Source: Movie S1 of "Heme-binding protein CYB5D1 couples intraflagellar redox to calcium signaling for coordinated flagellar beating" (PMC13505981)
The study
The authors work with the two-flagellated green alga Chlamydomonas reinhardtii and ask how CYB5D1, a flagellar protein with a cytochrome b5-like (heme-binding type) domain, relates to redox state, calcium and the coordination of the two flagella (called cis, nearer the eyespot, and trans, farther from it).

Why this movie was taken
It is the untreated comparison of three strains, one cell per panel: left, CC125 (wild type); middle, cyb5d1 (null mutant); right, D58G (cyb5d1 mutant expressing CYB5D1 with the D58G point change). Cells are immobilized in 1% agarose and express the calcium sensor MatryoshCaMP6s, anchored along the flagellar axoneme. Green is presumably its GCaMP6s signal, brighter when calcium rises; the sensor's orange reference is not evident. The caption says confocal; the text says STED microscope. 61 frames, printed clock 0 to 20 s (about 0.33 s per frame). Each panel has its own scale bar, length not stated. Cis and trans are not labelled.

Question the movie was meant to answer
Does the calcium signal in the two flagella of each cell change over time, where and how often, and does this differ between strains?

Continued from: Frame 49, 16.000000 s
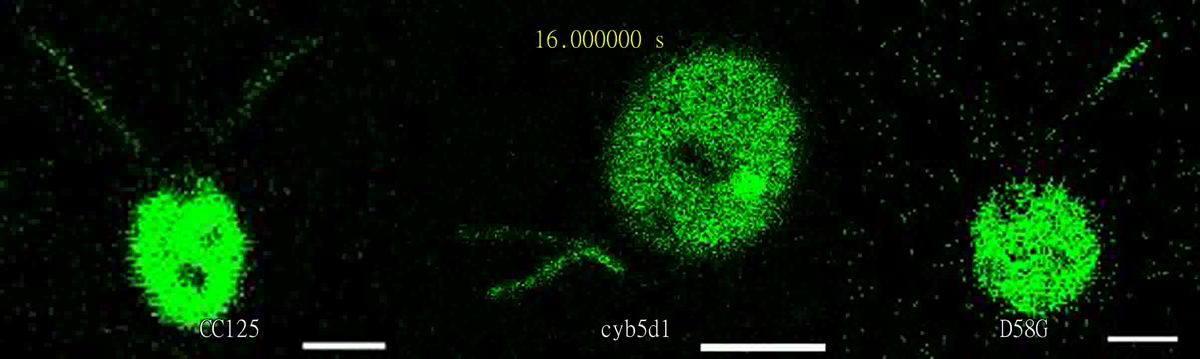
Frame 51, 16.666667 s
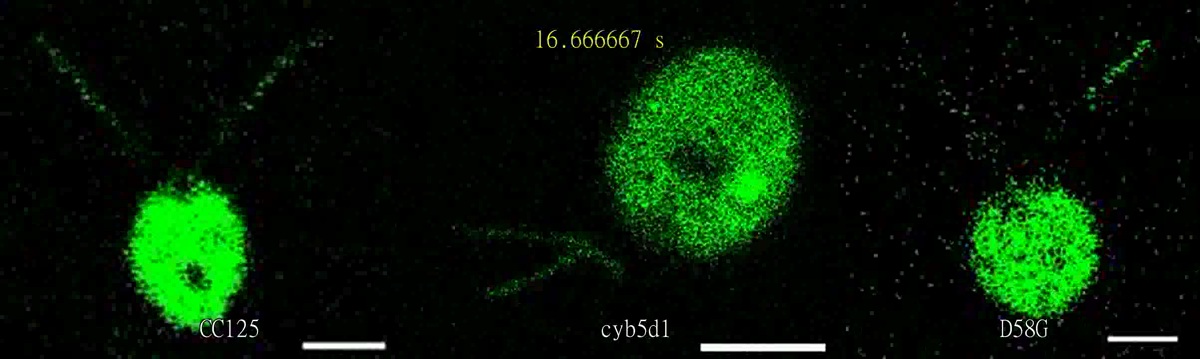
The cyb5d1 flagellum largely completes its sixth recovery, about 1.3 s after the peak. The arch loses its excess signal by 16.33 s, leaving the short stretch nearest the cell slightly strongest, and by 16.67 s that stretch has also faded. The basal lag therefore lasts only a frame or two, too brief to separate late calcium arrival from slow removal or overlap with the partner. The flagellum is now a faint trace but stays somewhat brighter than its partner and than its own level just before this firing, so clearance, probably by pumping, is not quite complete, or calcium is still leaking in. Whatever reopens the channels remains unseen.

In D58G, the active flagellum's distal elevation now subsides, from a continuous outer line to a weaker, patchy one. Its slow fall after repeated rises suggests that entry tapers off gradually rather than stopping abruptly, although small tilts could contribute.

Both wild-type flagella remain faintly traceable at similar levels, with no transient.

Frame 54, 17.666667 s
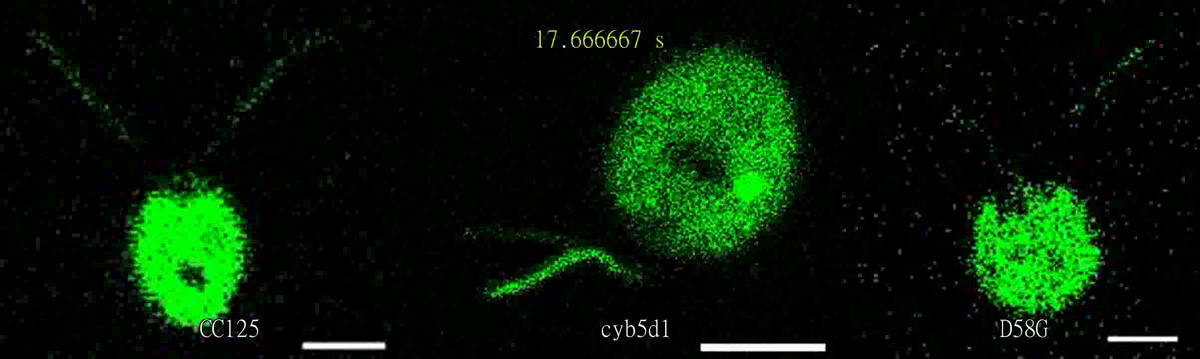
The cyb5d1 flagellum fires a seventh strong calcium transient, this time preceded by a smaller distal rise. The stretch just behind its tip brightens modestly by 17.0 s and holds, slightly weaker, at 17.33 s, while arch and base stay near baseline. By 17.67 s the flagellum is strongly lit from tip through arch, tapering toward the cell. As in the fifth event, the elevation probably began in the outer half. The pause suggests that a small local elevation can persist before a larger opening of channels, perhaps once a threshold is crossed, although spread within the last step is unresolved. The partner stays faint.

This peak comes 2.3 s after the sixth, shorter than the two 3.7 s intervals before it but longer than the early 1.3 s gap. The slowing seen so far therefore does not continue, and no fixed recovery time fits. In other work, flagellar calcium spikes are likewise irregular and differ between flagella, though spaced more evenly than chance (PMC9891718).

In D58G, the distal elevation persists as a thin line at 17.0 s, then fades to a patchy trace, with no new rise. Wild-type flagella show only flicker.

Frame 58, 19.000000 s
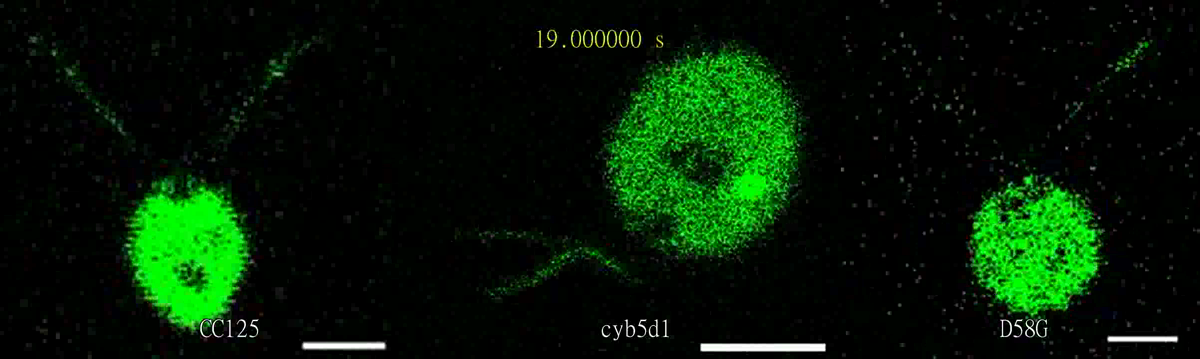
The cyb5d1 flagellum holds its seventh calcium transient briefly before clearing it. It stays about as bright at 18.0 s as at the 17.67 s peak and only a little weaker at 18.33 s, so entry probably continued, or GCaMP6s stayed largely calcium-bound after entry stopped. It then dims clearly at 18.67 s and drops to a weak trace by 19.0 s. Earlier recoveries started within one step, so the duration of entry may vary while removal remains effective.

The outer stretch weakens first, leaving the arch and its cell-facing side strongest at 18.67 s. With the distal start, this fits calcium reaching the proximal part later, as in the sixth recovery, though other events lacked this order and a tilt could contribute. The partner stays faint.

In D58G, the outer quarter of the active flagellum brightens again by 18.0 s, stays raised at 18.33 s and then weakens. This further rise strengthens the case for recurrent entry along this flagellum, smaller in extent than in cyb5d1. Wild-type flagella show only flicker.

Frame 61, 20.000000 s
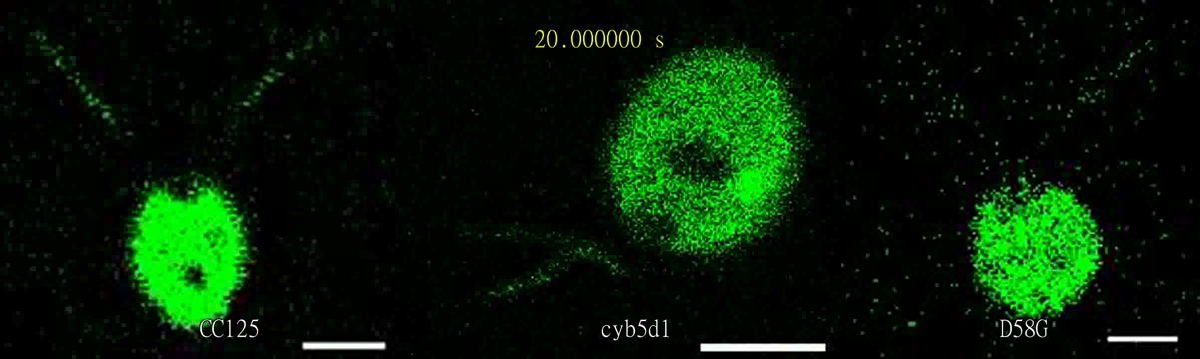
The movie ends with no flagellum firing. The cyb5d1 flagellum loses most of its seventh transient by 19.33 s, then levels off as a faint line still somewhat brighter than its partner, so a little calcium may linger or leak in. In D58G, the distal elevation shrinks toward the tip and fades to a sparse trace, again through a gradual decline, probably as entry tapers and pumps catch up.

Over 20 s, one cyb5d1 flagellum fired seven strong transients, 1.3 to 3.7 s apart, while its partner never followed. One D58G flagellum showed three smaller, partial-length rises, first along its middle and then twice toward its tip, besides a weak proximal one; its partner had at most one brief local rise. Wild type showed none. CYB5D1 may therefore restrain calcium entry, with residue 58 contributing, since recovery looked effective without the protein. That remains a guess: one cell per strain cannot separate genotype from cell-to-cell variation, and in other work control flagella fire spontaneously too (PMC9891718). Agarose may itself stimulate flagella, and without cis and trans labels or visible beating, neither flagellar identity nor a motor consequence can be assigned.

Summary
Chlamydomonas flagella can admit calcium through membrane channels, and axonemal MatryoshCaMP6s reports it near the dynein motors. Wild-type flagella stayed low throughout, with only flicker. In cyb5d1, one flagellum fired seven strong transients, peaking at 2.0, 3.33, 5.33, 8.0, 11.67, 15.33 and 17.67 s, while its partner never fired comparably. Each large rise was abrupt and covered most of the visible length. Signal usually halved in 0.5–0.6 s and was mostly gone in little over a second, except that the second transient interrupted the first decline and the last held for about 0.7 s. Calcium removal, probably by pumps, therefore seems to work without CYB5D1, although slow GCaMP6s release hides its true rate. In D58G, one flagellum raised calcium along its middle at 5.7–7.0 s and toward its tip at 14.0–16.7 and 18.0–18.7 s, besides an early signal near the tip and a weak proximal rise from 4.0 s. Its partner had one faint local rise at 12.0–13.0 s. The flagella kept their shapes, so no motor effect was seen. Recurrent channel opening probably drives these events, and CYB5D1 may restrain it, but the movie identifies no channel, calcium source or trigger. Another cyb5d1 cell still fires in the companion movie with 1 mM EGTA, so entry from outside is not established.

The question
Partly. The flagellar signal changes over time, and the three cells differ clearly. Wild type shows no transient in 20 s. The cyb5d1 cell fires seven times, 1.3–3.7 s apart and without a fixed period, along most of one flagellum (compare 11.67 s with 7.0 and 13.67 s). D58G shows three smaller, partial-length rises in one flagellum (raised at 6.0, 15.33 and 18.33 s, low at 11.67 and 20.0 s). Repeated rise and fall along an unchanged path makes focus drift unlikely for cyb5d1, less so for D58G. One cell per strain cannot establish a genotype effect, especially as control flagella fire spontaneously in other work (PMC9891718). Brightness is not comparable between panels without the reference, and cis and trans are unassigned.

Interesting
1. Only one cyb5d1 flagellum fires, although both membranes join the cell's. Independent firing is known from other Chlamydomonas cells (PMC9891718, PMC3555763), and in the companion EGTA and oxidant movies both flagella of other cyb5d1 cells fire, often at different times. The silent partner may therefore be a feature of this cell or this period. Confidence in the asymmetry here is high; its cause is unknown. Mark the eyespot in many cells, record for longer, and use the sensor's reference to check loading.

2. Transients do not start in one fixed place. The first lights the arch and cell-facing stretch before the tip (2.0–2.33 s); the fifth starts in the outer half, then reaches the tip and lastly the base (11.0–11.67 s); the seventh is preceded by a small rise behind the tip (17.0–17.33 s). Distal CAV2 could explain the outer starts but not the first. Confidence is moderate, since other onsets were unresolved. Fast line scans along the flagellum, with and without CAV2, would test this.

3. The firing flagellum keeps its arch through seven transients. Calcium may be insufficient to change bending, or agarose may block movement or even provoke entry. The constant shape is clear; the reason is not, and in the companion EGTA movie one cyb5d1 flagellum bends during a transient (near 24.7 s). Image calcium and beating together in pipette-held, free-flagella cells at high speed.

